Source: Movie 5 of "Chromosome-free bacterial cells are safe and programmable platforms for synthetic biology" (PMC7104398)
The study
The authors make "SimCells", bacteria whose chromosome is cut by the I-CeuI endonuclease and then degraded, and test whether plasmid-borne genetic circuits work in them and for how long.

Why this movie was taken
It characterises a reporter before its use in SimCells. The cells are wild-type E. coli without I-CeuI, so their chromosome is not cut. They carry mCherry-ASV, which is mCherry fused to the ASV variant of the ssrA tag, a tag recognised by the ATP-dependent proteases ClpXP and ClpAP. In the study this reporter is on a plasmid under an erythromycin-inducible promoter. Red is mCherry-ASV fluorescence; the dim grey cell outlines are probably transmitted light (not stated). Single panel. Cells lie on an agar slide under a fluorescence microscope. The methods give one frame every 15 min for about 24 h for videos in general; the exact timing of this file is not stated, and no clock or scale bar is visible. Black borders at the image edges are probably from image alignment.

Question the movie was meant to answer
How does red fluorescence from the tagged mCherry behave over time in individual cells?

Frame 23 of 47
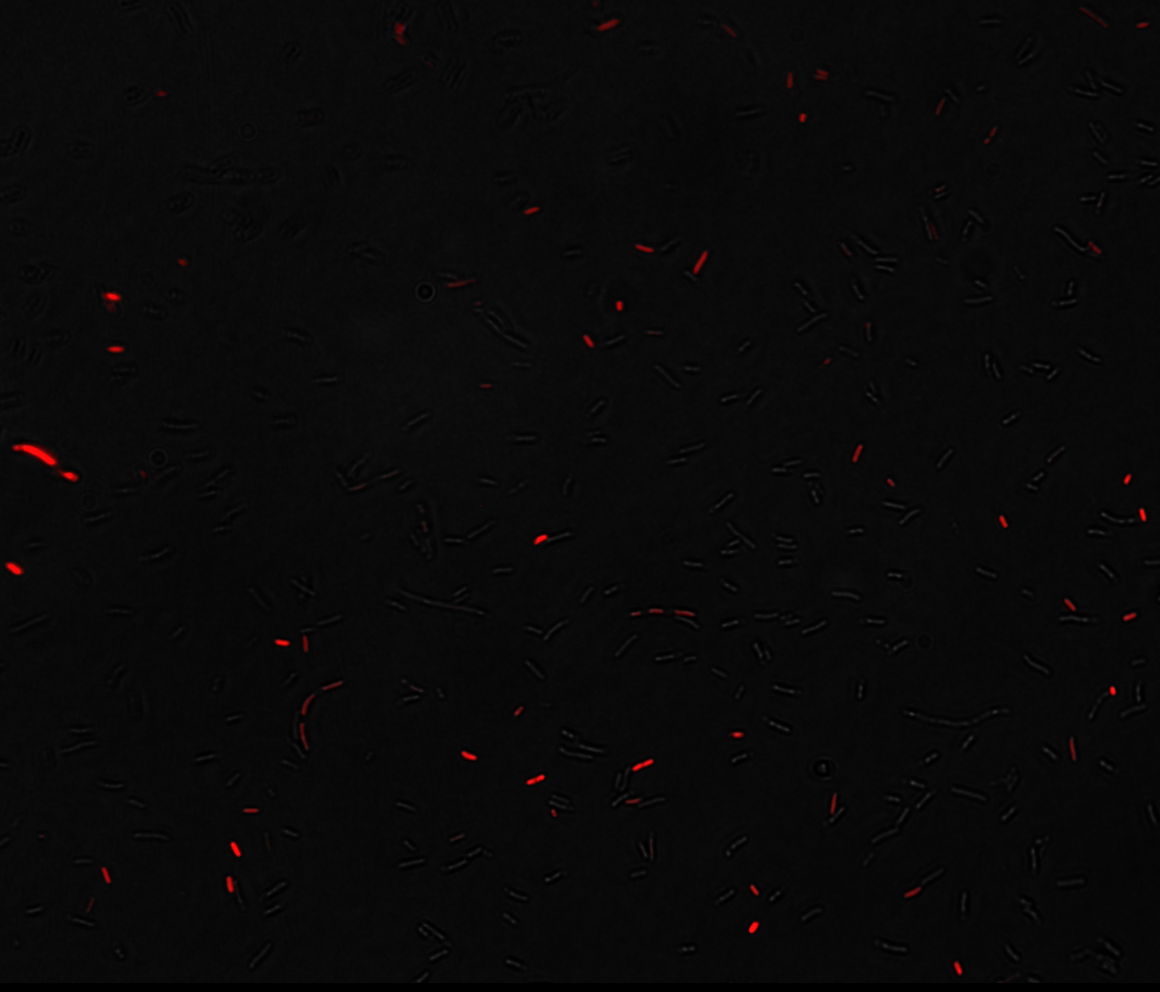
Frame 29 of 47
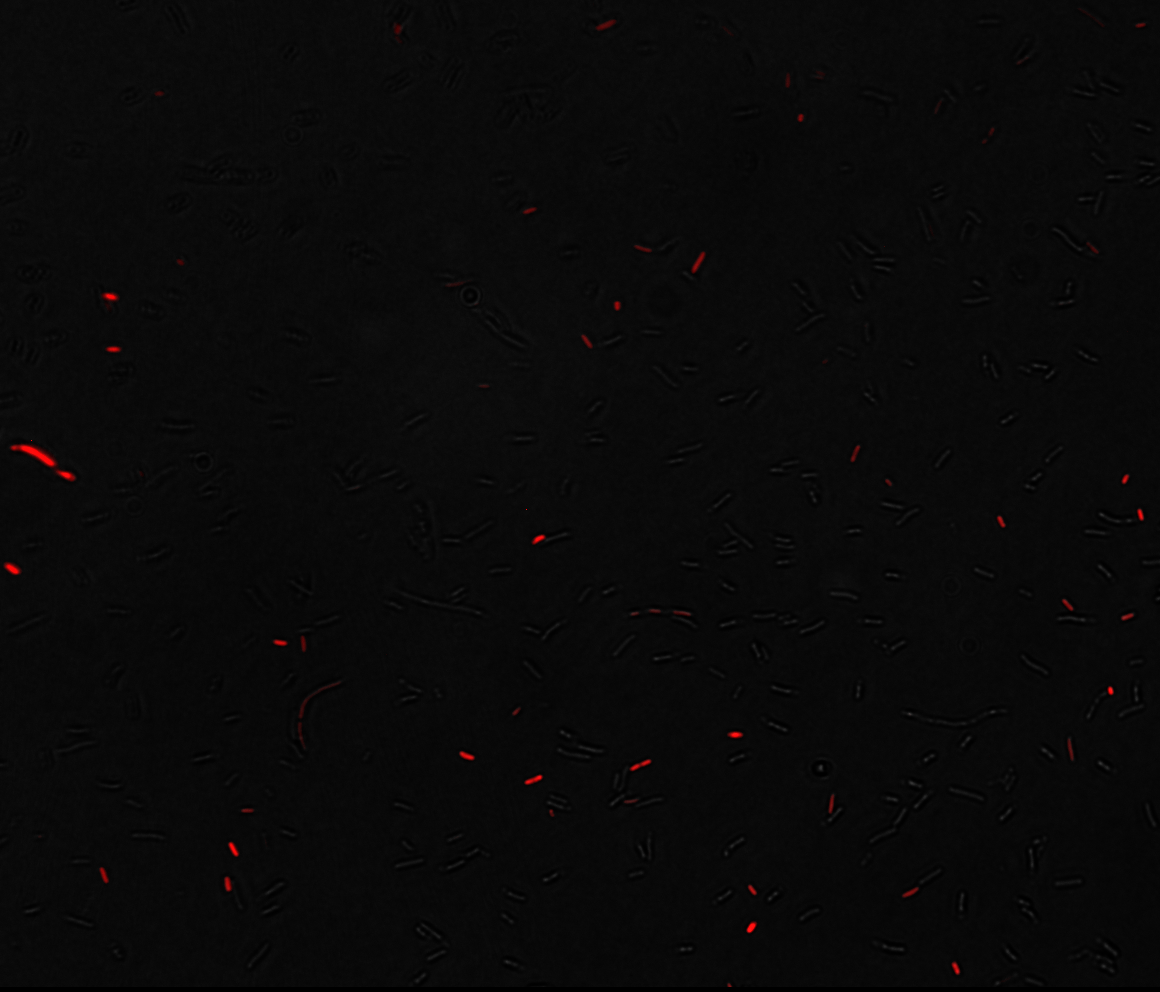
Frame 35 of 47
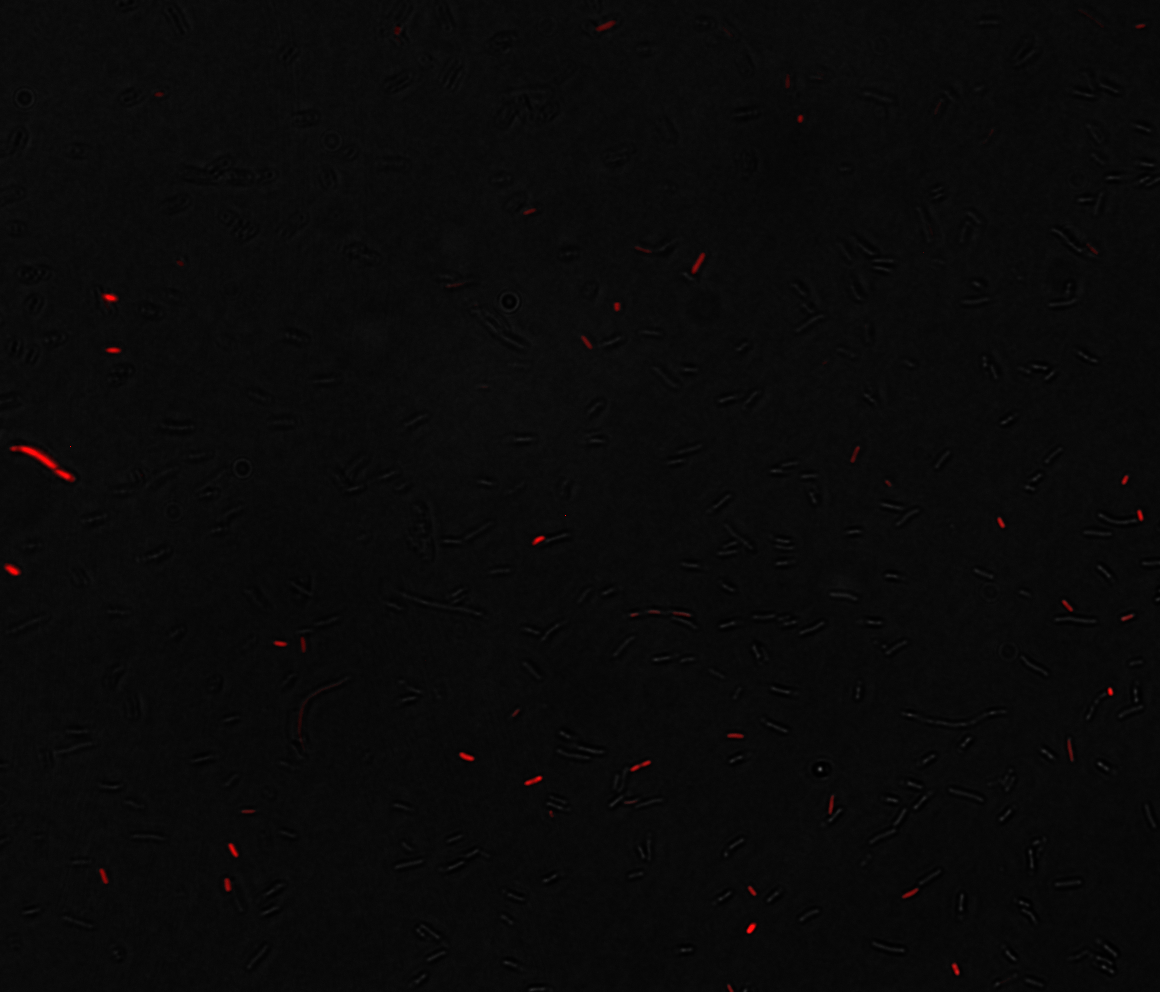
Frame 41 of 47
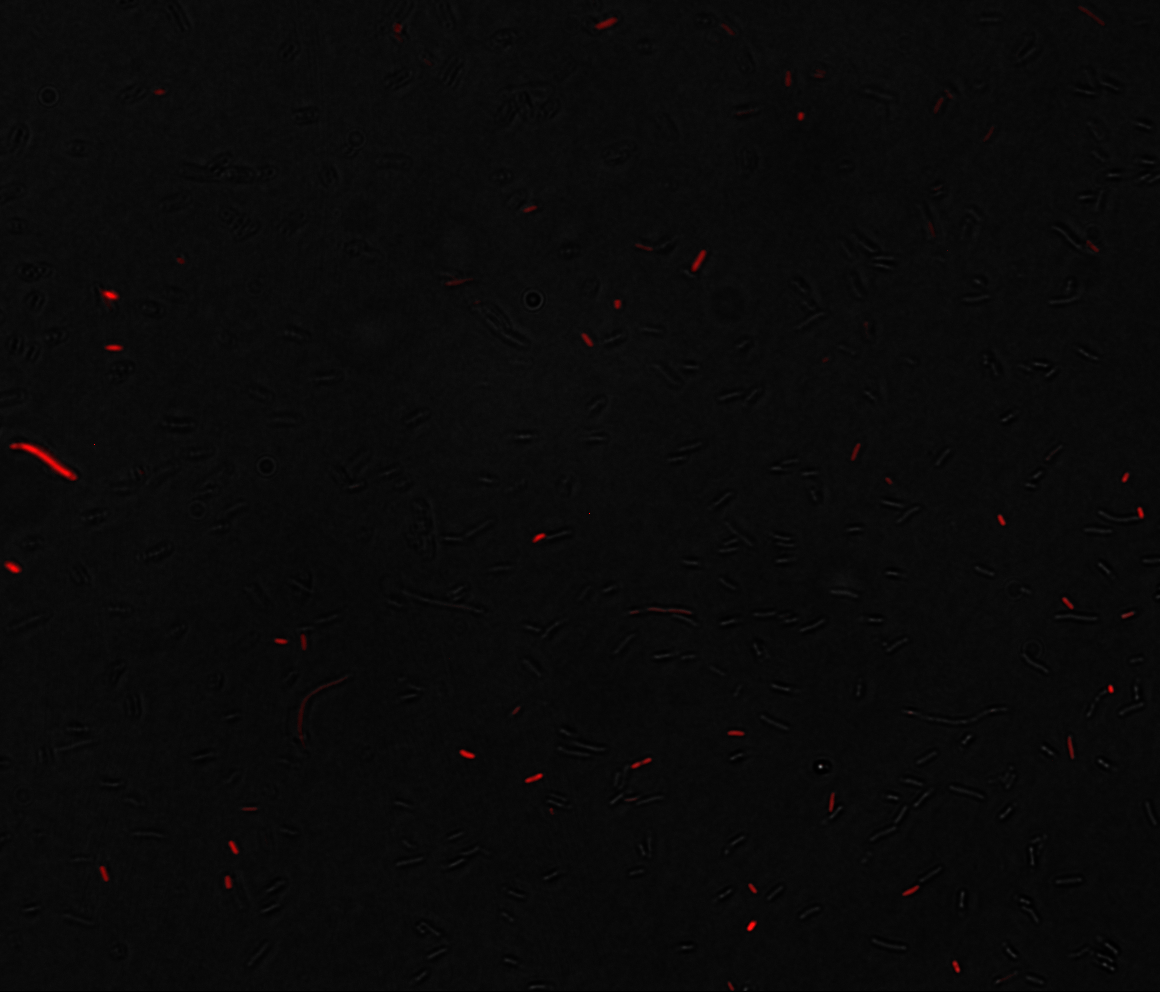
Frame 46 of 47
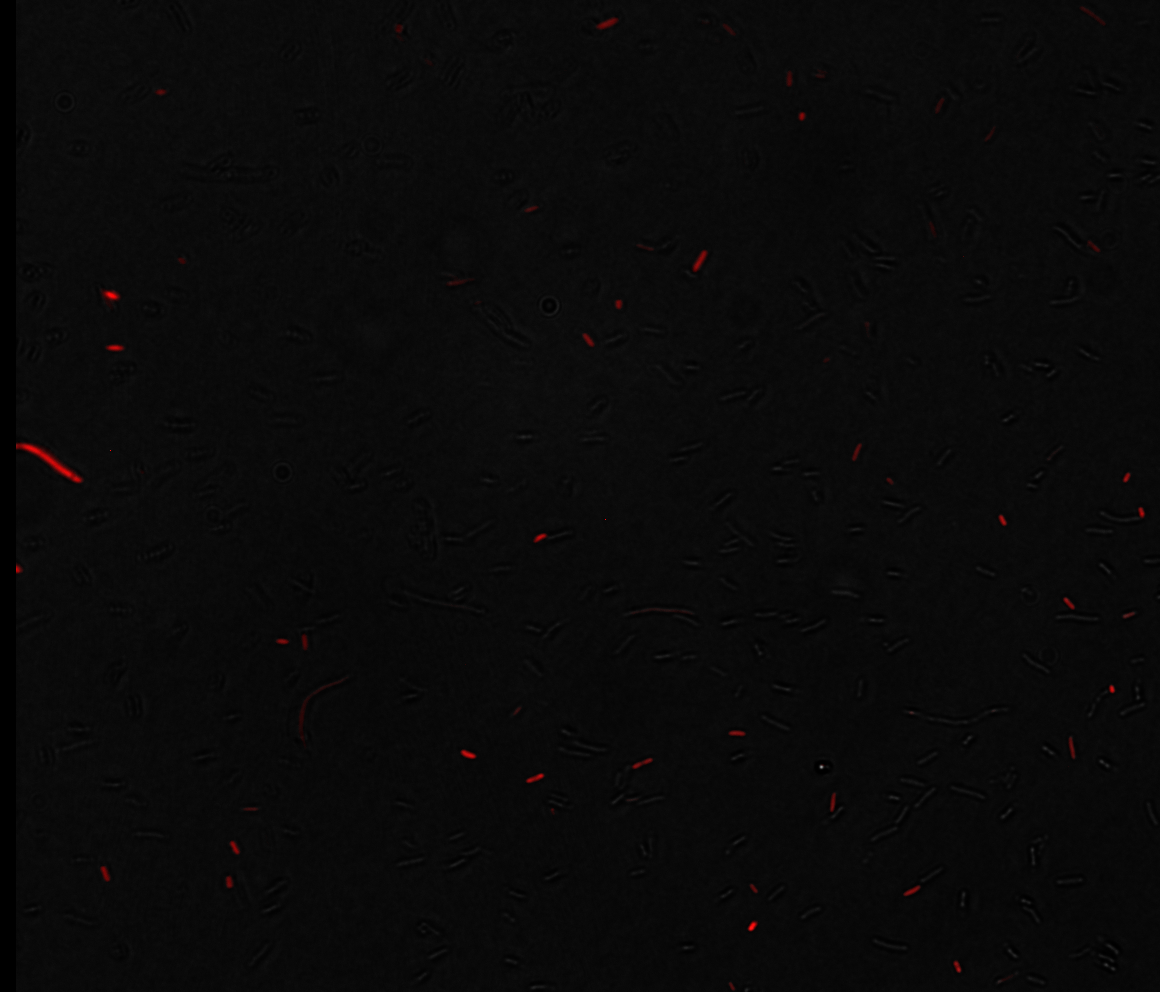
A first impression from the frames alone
Gaps between fluorescent segments close late, one filament at a time. Seen: the curved chain becomes continuous by frame 31, the left-hand filament at frame 36, and the long chain from frame 41. In the left filament the smaller segment lengthens toward the larger one over many frames before they join, so closure is progressive and not just a blur. Peak brightness falls in the chains. Known: plasmolysed E. coli can refill spaces between membrane and wall. Inference: the inner membrane may become permeable to small solutes while still retaining protein, a step before the leakage that empties other cells. If so, death here has separable stages.

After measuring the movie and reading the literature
Shrunken bacterial contents refill gaps, one cell each
In three E. coli filaments all five gaps between red segments filled in, each filament at its own time; in one of the three both gaps also filled for a single frame and reopened, but why this happens was not tested.

What cannot be tested comes first. There is no membrane stain, voltage dye, permeability dye or viability assay, so the cause of the change, and whether these cells are dying, are untested.

E. coli under osmotic stress can pull its cytoplasm away from parts of the wall. Three filaments here look like that: red segments separated by dark gaps within an apparently continuous outline. All five gaps in these three filaments later closed in red: the left one by frame 36, the curved chain's two by frame 30, the long chain's at frames 42 and 45. Closure took several frames and was staggered between filaments. Transmitted light changed with closure in two of the five gaps; in the other three its minimum did not. Blur is unlikely, because the lit width narrows as gaps fill, though dimming contributes to that.

Two whole-field brightness offsets, at frames 28 and 40, are artefacts. They coincide with the steps in Fig. S6 at 405 and 585 min. The first works against closure; the second slightly assists the long chain.

The most informative event was missed. At frame 11 the long chain filled both gaps, with integrated red 2% lower and peak 17% lower; by frame 12 both had reopened. This is one of three filaments and one frame. A further cell began continuous, split, and later rejoined, the last step confounded by the frame-40 offset. So in at least one filament, filling a gap was not a final step.

Does the membrane leak solutes but hold protein? Partly supported. The left and curved filaments stay red after joining. But the long chain fell to 0.35 of its frame-40 peak by frame 47 (population median 0.79), and the curved chain fell to 0.58 over frames 27-40 (median 0.75). One short cell lost 47% of its red in a single interval while lengthening, when four control cells changed by at most 3%. Spread below the display threshold may inflate these losses. Length gain in the short cell was largely offset by narrowing, so swelling is not proved.

Reversal of plasmolysis in these cells is the likeliest account, about 70%. Passive leak as its cause is about 40%; live adaptation remains open. It is not general: 2 of 59 objects lengthened by more than 4 px.

The source paper's searched text and opened figures do not report it. The nearest opened paper, PMC3325977, shows shrinkage and recovery after imposed shock. What remains is unprompted, staggered gap closure in three filaments. Closer starvation papers cited in PMC9728487 were not opened. Neither other movie opened shows it.

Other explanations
1. Blur, focus or display only (about 7%). Against: lit width falls as gaps close (long mean 3.4 at f8 to 2.4 at f47), filaments close at different times, and 2 of 5 gaps change in transmitted light. For: 3 of 5 gaps show no matching transmitted minimum change, and dimming itself narrows the lit width.

2. Live osmoadaptation or local water change, not death (about 30%; a form of plasmolysis reversal). For: the f11 reopening in 1 of 3 filaments and the split-and-rejoin cell. Against: late closures stay closed while signal declines. Not separable without dyes.

3. Shape change with little volume gain (about 15%). For: the short cell's length x width squared is 347 (f27) and 369-381 (f33-39); filaments narrow too. Against: widths are near the optical limit.

4. Adjacent separate cells or growth (about 10%). Against: on-axis transmitted features keep position; growth does not explain f11.

5. Compartment fusion: cannot tell. The left profile evens out by f44; the curved chain keeps a slope to f47. Septa are not visible either way.

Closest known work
Nearest opened: PMC3325977 (passages read): single-cell E. coli cytoplasm shrinks from the poles under hyperosmotic shock and recovers in 15-20 min, then hours for large shocks. Same: cytoplasmic shortening and re-expansion. Differs: imposed sucrose shock. What is left as new: unprompted, staggered closure of internal gaps in 3 filaments, with one temporary closure.

PMC9728487 (passages read): envelope integrity and ion homeostasis in starvation; says tol-pal is essential to reach plasmolysis in starvation. It cites Shi et al. 2021 (PMC8214708) and a Schink et al. preprint (PMC12442809); neither was opened, and the latter may already describe loss of plasmolysis at death (recalled, a lead only).

PMC7285182 (passages read): filamentous and plasmolysed E. coli in magnesium sulfate, electron microscopy; no refilling in those passages.

PMC5509375, PMC6338858 (LL-37) and PMC8386018 (polar plasmolysis in mutants): abstract openings only.

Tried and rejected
- Field-wide relaxation at f11: no object lengthened by more than 3 px (two shortened). The same automated test also failed to flag the long filament, so this negative is weak.
- Late refilling as a general behaviour: rejected, 2 of 59 objects gain more than 4 px.
- The f28/f40 offsets as cause of closure: rejected for curved and left; partial aid for long; confounds the (990,130) rejoining.
- Transmitted minimum as a general second proof: succeeds clearly in 1 of 5 gaps, with correlation supporting a second; fails in 3.
- Protein conservation in the left filament: not possible (saturated).
- Volume from length and width: too close to the optical limit, used only as a caution.

